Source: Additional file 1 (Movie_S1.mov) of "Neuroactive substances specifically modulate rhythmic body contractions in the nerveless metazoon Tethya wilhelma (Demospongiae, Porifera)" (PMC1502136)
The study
Sponges have no nerves or muscles, but this species can contract its body. The authors add substances known to be neuroactive in other animals to the seawater around living sponges, and use time-lapse imaging to test whether they affect body contraction, its timing or its strength.

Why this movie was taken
It is the nicotine experiment. One whole, untreated-then-treated sponge sits in a closed, aerated seawater chamber. Nicotine stock was injected into the circulating water, not directly onto the animal, to reach 25 and then 50 µM; a printed label marks the application. Single greyscale view with flash lighting: the sponge is whitish on black, with no stain or fluorescent marker. The paper calls the projections from the body surface body extensions. The authors measured projected body area from such images. The printed clock runs from 0 to 882 min, about 3 min per frame; playback is 2300-fold. Scale bar 5 mm.

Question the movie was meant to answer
How do the sponge's body size and shape behave over time before and during nicotine exposure, and does anything differ between the two periods?

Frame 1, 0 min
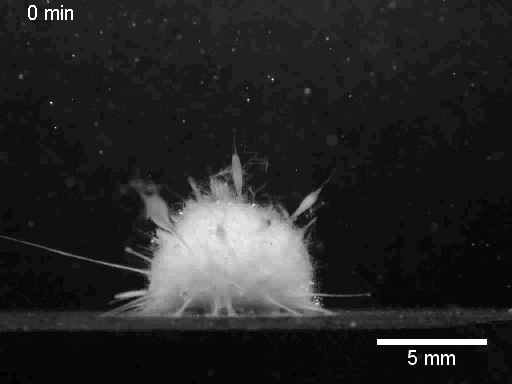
*Tethya wilhelma* is a ball-shaped demosponge with no nerves or muscles. From other work, flagellated choanocyte chambers pump seawater in through surface pores, along canals and out through an osculum, and radial bundles of siliceous spicules stiffen the body. Contraction is attributed mainly to the flattened endopinacocytes that line the canals: as they shorten, the canal lumen almost disappears [PMC4237394], water is expelled and the body shrinks; it refills as they relax. Because this happens spontaneously and rhythmically, cells must coordinate without neurons, probably by diffusible messengers. Nicotine, an agonist of certain acetylcholine receptors in other animals, tests whether a related chemical pathway can drive or retime that effector. Nicotinic receptors have not been identified in sponge genomes [PMC6825365], so a response alone would not identify the receptor.

The untreated sponge is now a broad dome about 7.4 mm wide and 5.5 mm high with a bristly surface; one frame cannot show where it is in its cycle. Basal body extensions reach down to the substrate and probably anchor it, while longer filaments reach sideways. Upper extensions carry spindle-shaped swellings, possibly developing buds. One of these, blurred beyond the shoulder on a thin stalk crossing the body, probably points toward the camera. Small dark spots could be openings or surface pits; the osculum is not identifiable with confidence. This is the baseline for projected area.

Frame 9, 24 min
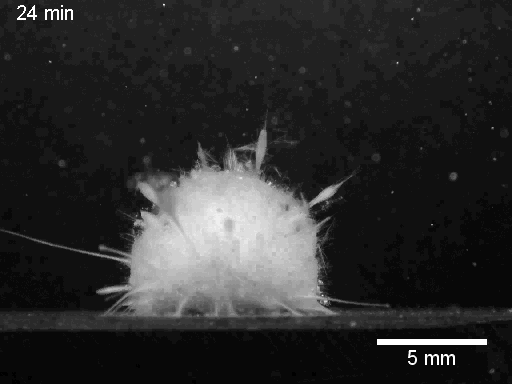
The untreated sponge is re-expanding, so at 0 min it was contracted. By 24 min its body has widened from roughly 7.4 to 8.6 mm and risen from about 5.5 to 6.7 mm, adding nearly 50% to its projected area. Little changes in the first 3 min; more than half of the gain follows by about 12 min, then the widening slows while the dome still rises.

Such reversible swelling is too fast for growth. Probably the contracted pinacocytes are relaxing, so canals and other water spaces reopen and seawater refills them. In this species the early, rapid phase of expansion is attributed to elastic energy released from the extracellular matrix, which partly inflates the canals so that the choanocyte chambers can resume pumping [PMC4237394]; the fast start here fits that. The upper extensions ride outward with their spindle-shaped swellings little changed, while basal extensions keep their contact points, so the body expands over a fixed footing. No nicotine label has appeared, so this belongs to the spontaneous cycle against which treatment must be judged.

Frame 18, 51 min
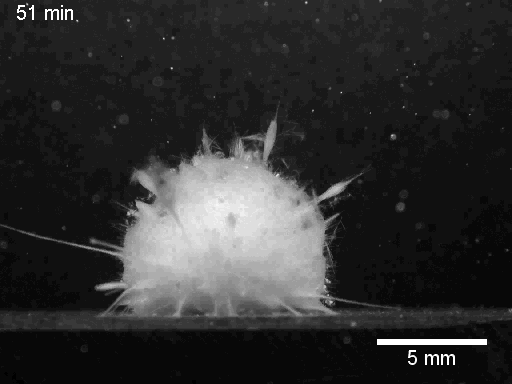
The untreated sponge is still refilling, but more slowly, as expected for an animal late in the relaxation phase. Its body widens steadily from about 8.6 to 9.2 mm and rises from about 6.7 to 7.2 mm, adding roughly 15 to 20% to its projected area, less than half the gain of the previous 24 min. Probably most of the contractile pinacocytes have already relaxed. The slow late phase of expansion in this species has been proposed to depend on pressure from resumed choanocyte pumping [PMC4237394]; here it would fill the canals and lacunae against increasingly stretched tissue.

The flanks bulge outward while the basal extensions keep the same contact points, supporting expansion over a fixed footing. The upper extensions are carried outward with their swellings little changed. The dark patch on one shoulder has a thin stalk rooted lower on the body and a blurred end beyond the outline, so it is best read as a swollen extension pointing toward the camera. Expansion carries the surface up behind it, making it look like a mark on the body. Refilling so far takes about 50 min, a baseline for later cycles.

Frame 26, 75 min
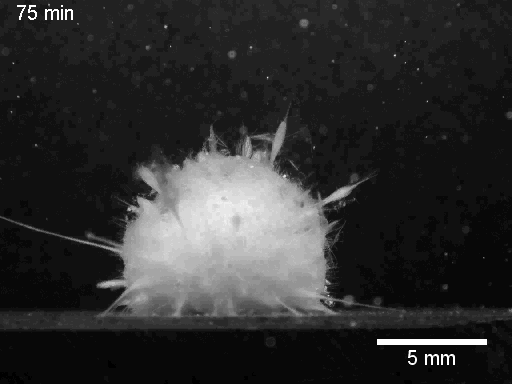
The untreated sponge has almost finished refilling and is settling near its expanded plateau. Its body measures about 9.2 mm wide and 7.3 mm high, only 1 to 3% more projected area than at 51 min, close to my reading error. Contractile tone is probably low now, with water pressure in the canals roughly balanced by the stretched tissue and spicule skeleton. Nearly all the recovery therefore falls within the first 50 min or so.

The upper body meanwhile leans gradually to one side: its apical extensions and central dark spot shift together by about 0.2 to 0.4 mm, while the basal extensions hold their contact points. This suggests a gentle roll or uneven tension between flanks rather than swelling; no detached foothold shows crawling. The swollen camera-facing extension stays in front of the shoulder, its stalk still visible, and only its contrast against the body changes, so nothing here reports a pore field opening or closing. No nicotine label has appeared.

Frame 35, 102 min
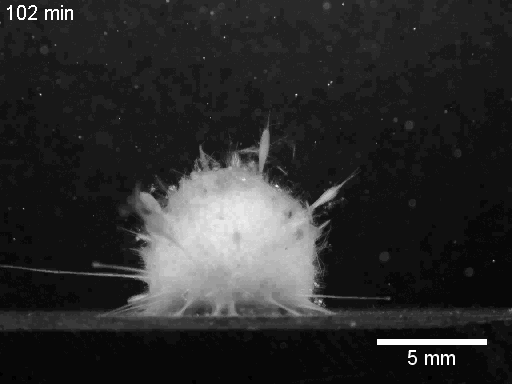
The untreated sponge has ended its expanded phase and is contracting, with no nicotine label yet. The dome settles from about 81 min, losing some 0.3 mm of height by 90 min while its overall width holds near 9.2 mm. The flanks then draw in, mostly between 96 and 102 min. At 102 min the body is about 7.8 mm wide and 6.7 mm high, a little over a fifth less projected area. The width is nearing its 0 min value but the height is not, so contraction is unfinished.

Probably pinacocytes shorten in a coordinated way, narrowing canals and expelling water. The order is uneven: the apex, the shoulder bearing the camera-facing extension and the flank below it shrink first, while the opposite flank stays full or bulges slightly until about 96 min. That fits local onset followed by spread over 10 to 15 min, and contraction waves are reported for this species [PMC4237394]; a roll of the body could produce part of it.

Basal extensions keep their contact points as the flanks retreat, lateral filaments swing with their roots, and the spindle-shaped swellings barely shrink, placing the volume change in the main body. The camera-facing extension swings outward across the shoulder as the surface beneath its stalk retreats.

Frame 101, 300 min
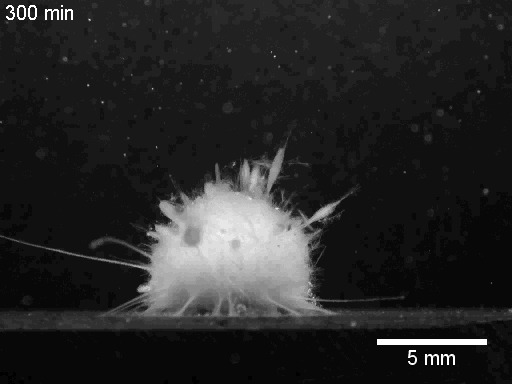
The sponge completes the contraction under way at 102 min and then runs through nearly two full spontaneous cycles. It bottoms near 108 to 111 min, refills to about 9.2 by 7.3 mm and stays expanded until about 183 min, contracts to a second low near 210 min, and refills to about 9.1 mm wide by 276 min. It settles by 288 min and at 300 min, about 7.5 by 5.7 mm, has lost some 38% of its expanded projected area. The lows are thus roughly 90 to 100 min apart. Refilling takes about 40 min, whereas contraction takes about 25 min, most of it in the last 12 or so; active pinacocyte shortening therefore outpaces passive recoil and refilling. Similar limits suggest an internal pacemaker-like process and little lasting deformation.

Each contraction also swings the camera-facing extension. As the dome sags it droops across the front of the body (195 to 201 min), then the collapse lifts it above the outline, where at 108 to 111 and again near 210 min it shows as a blurred spindle on a thin stalk, possibly budding. The apical extension comes upright at both lows and leans again on refilling, so the upper surface tilts reversibly with each cycle. The basal footholds persist. No nicotine label appears.

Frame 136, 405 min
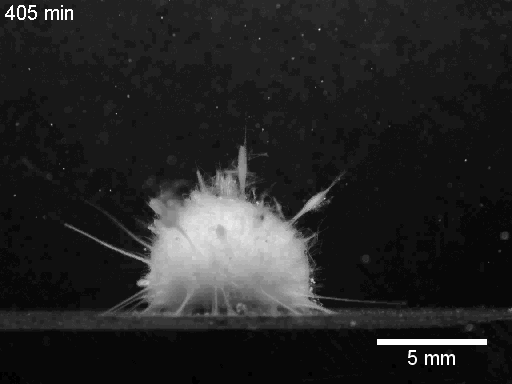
The untreated sponge completes another spontaneous cycle. Just after a low near 303 min it refills from about 7.5 mm wide and 5.7 mm high to 8.8 by 7.2 mm by 354 min, holds near that size through 369 min, settles in height by 387 min, and is contracted again at 405 min, about 7.4 by 5.6 mm. The low-to-low interval is roughly 102 min and the contraction, near 40% of projected area, is as strong as before. The expanded plateau is slightly smaller, by about 3 to 5% in area, so the body refills a little less while still untreated. As before, loss of height precedes the rapid drawing-in of the flanks. No nicotine label has appeared.

The contraction again tilts the upper body: the tall apical extension turns upright, the central spot rises, and the swollen camera-facing extension swings up to the shoulder with its thin stalk showing. One long lateral filament shortens from about 7 to 4.1 mm, continuing through both refilling and contraction and staying in sharp focus. This is probably its own slow retraction, since swinging toward the camera should blur it. A blurred neighbour rooted close to it lengthens over the same period, so extensions appear to grow and retract individually.

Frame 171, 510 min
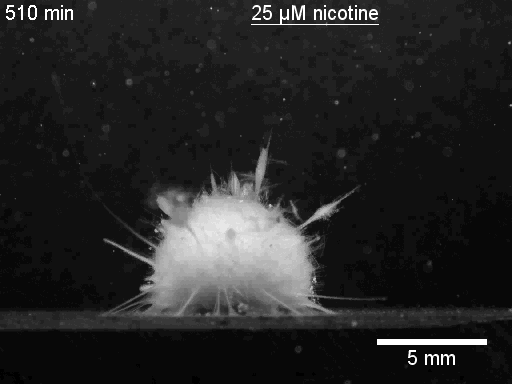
The sponge has passed through its first cycle with nicotine without an obvious immediate response. The 25 µM label, absent at 432 min, is on by 435 min, while the sponge is still refilling. The pinacocytes probably keep relaxing: the body grows from about 7.4 by 5.6 mm at 405 min to 8.9 by 7.2 mm by 456 min, stays expanded through 474 min and loses a little height by 492 min. By 510 min it has contracted to about 7.3 by 5.6 mm. This low-to-low interval of roughly 105 min, its expanded size and its 40% loss of area resemble the last untreated cycle, so neither timing nor strength clearly changes, though slow uptake could delay an effect.

As in untreated contractions, the apex and one flank shrink before the opposite flank, which stays full until about 498 min. The dark camera-facing extension swings in front of the body during refilling and returns to the shoulder on contraction, its stalk again visible. The long lateral filament shortens steadily from about 4.1 to 2.5 mm throughout the cycle, strengthening the case for its own retraction; this began before nicotine, so it cannot be attributed to it.

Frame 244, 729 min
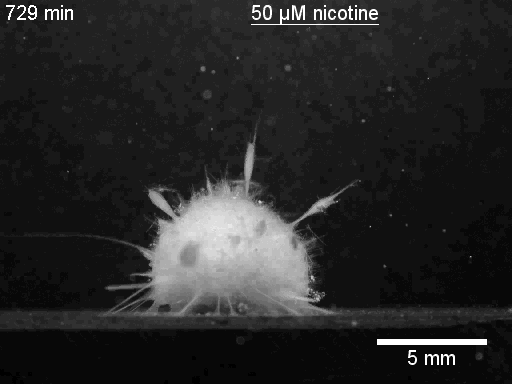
The sponge keeps its contraction rhythm through the step to 50 µM nicotine. It completes a cycle under 25 µM, reaching a low at about 626 min, refills to about 8.8 by 7.2 mm by 666 min, and is still expanded when the 50 µM label comes on at 672 min. It holds that size through 702 min, then shrinks to about 7.1 by 5.6 mm at 729 min. The lows at 510, 626 and 729 min are about 115 and 103 min apart, and each contraction removes about 41% of projected area, so any change in timing or strength is small. The higher dose neither triggers immediate contraction nor blocks pinacocyte shortening, though it has acted for only about an hour.

Body extensions change more. The retracting lateral filament is down to a stub of about 1.5 mm by 615 min, and a long basal one opposite has shortened or detached by 627 min. A short extension near the base lengthens to about 2 mm, while a thin blurred filament swings nearly horizontal. The swollen camera-facing extension hangs before the base by 711 min, bulb below the footing. As the body collapses it swings back up, so the dark spot on the flank at 729 min is this extension seen nearly end-on. It has not been released as a bud, and none of these changes can be tied to nicotine.

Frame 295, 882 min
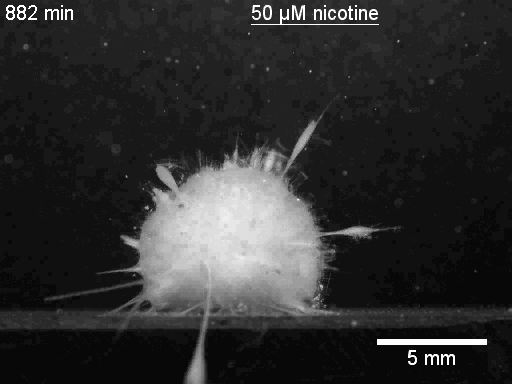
The sponge completes a weaker contraction under 50 µM nicotine and is refilling as the record ends. It is expanded at about 8.6 by 7.1 mm from 780 to 819 min, loses height by 831, and collapses largely by 843. It loses only about a third of its projected area, against about 40% in earlier contractions, and stays near its low for some 20 min (about 840 to 858) instead of 6 to 9 before refilling to 8.3 by 6.9 mm by 882. The order changes too: apex and both flanks shrink nearly together, without the delayed opposite flank seen in most earlier contractions. The low, near 849 min, comes about 120 min after 729, the longest interval of the record. Pinacocytes still contract and relax after some three hours at this dose, but recruitment or force may be reduced. This is one contraction in one animal, so delayed nicotine action, fatigue and handling cannot be separated.

As the body refills after 729 min the swollen camera-facing extension swings from the flank down in front of the base and stays there, even through the contraction that had lifted it in earlier cycles. From 756 to 882 min its tip sinks by at least 2 mm, suggesting stalk elongation independent of body volume, though tilting toward the camera could contribute. A lateral extension near the base lengthens from about 2 to more than 4 mm.

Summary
*Tethya wilhelma* works as a slow hydraulic body without nerves or muscles. Probably pinacocytes shorten together, narrowing canals and expelling seawater; as they relax, elastic recoil and then choanocyte pumping refill the body, as proposed for this species [PMC4237394]. The sponge begins contracted, refills from about 7.4 to 9.2 mm wide by 51 min, plateaus near 75 min and contracts from about 81 min. Contracted lows fall near 110, 211, 303, 405, 510, 626, 729 and 849 min. Each contraction takes roughly 20 to 25 min, most of it in the last 12 to 15, whereas refilling takes 36 to 45 min. Projected area falls by about 40% in the first seven contractions and by about 34% in the last, which also holds its low for some 20 min. Nicotine at 25 µM is on by 435 min and 50 µM by 672 min; cycling continues under both. The record ends with the sponge refilling at 882 min. Basal extensions keep much of the footing throughout, although other extensions lengthen, shorten or disappear, and the upper body tilts with each cycle.

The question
Partly answered. Before nicotine, the sponge cycles spontaneously between about 9 by 7.3 mm and 7.5 by 5.8 mm, with lows about 101, 92 and 102 min apart. During nicotine, it neither contracts on application nor stops cycling. The intervals ending during exposure are about 105, 116, 103 and 120 min, averaging some 10 to 15% longer. Intervals of 90 to 114 min occur in untreated stretches of two other sponges from the study, so only the last stands out. Expanded width drifts from about 9.2 to 8.6 mm, but this began before nicotine, between the plateaus at 270 and 369 min. The clearest difference comes late: the contraction about three hours into 50 µM is shallower, longer-held and more nearly synchronous than any before. It is a single event in one animal without a matched control, so a slow nicotine effect is possible but unproven. The movie excludes a large immediate effect; caffeine and adrenaline in the same study disturb the rhythm far more.

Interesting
1. The sponge loses height before most of its flank collapse, and in most contractions the apex and one flank shrink 5 to 15 min before the opposite flank, which may bulge meanwhile. Contraction may begin locally and spread while displaced water fills the slack side, or the body may roll. The order is fairly certain, the cause is not. Three-dimensional imaging with particle tracking of outflow could distinguish them.

2. Extensions change length independently of the body. One lateral filament shortens from about 7 to 2.5 mm between 300 and 510 min, starting before nicotine, and on to a stub; a neighbour lengthens meanwhile. A swollen one hangs below the base from about 741 min and sinks further. This suggests local cell movement or remodelling, perhaps linked to budding or foothold search. Confidence is fairly high for the retraction and moderate for the rest, because tilting mimics length change. Two-camera tracking with labelled cells and cytoskeletal inhibitors would test it.

3. The upper body tilts over its footing in step with volume: the apical extension comes near upright at each low and leans outward on each refilling, with a slow net increase in lean by 882 min. Uneven contraction could reorient the sponge or precede crawling. The reversible tilt is clear, its function speculative. Surface markers tracked with and without nicotine, plus varied current direction, would test this.

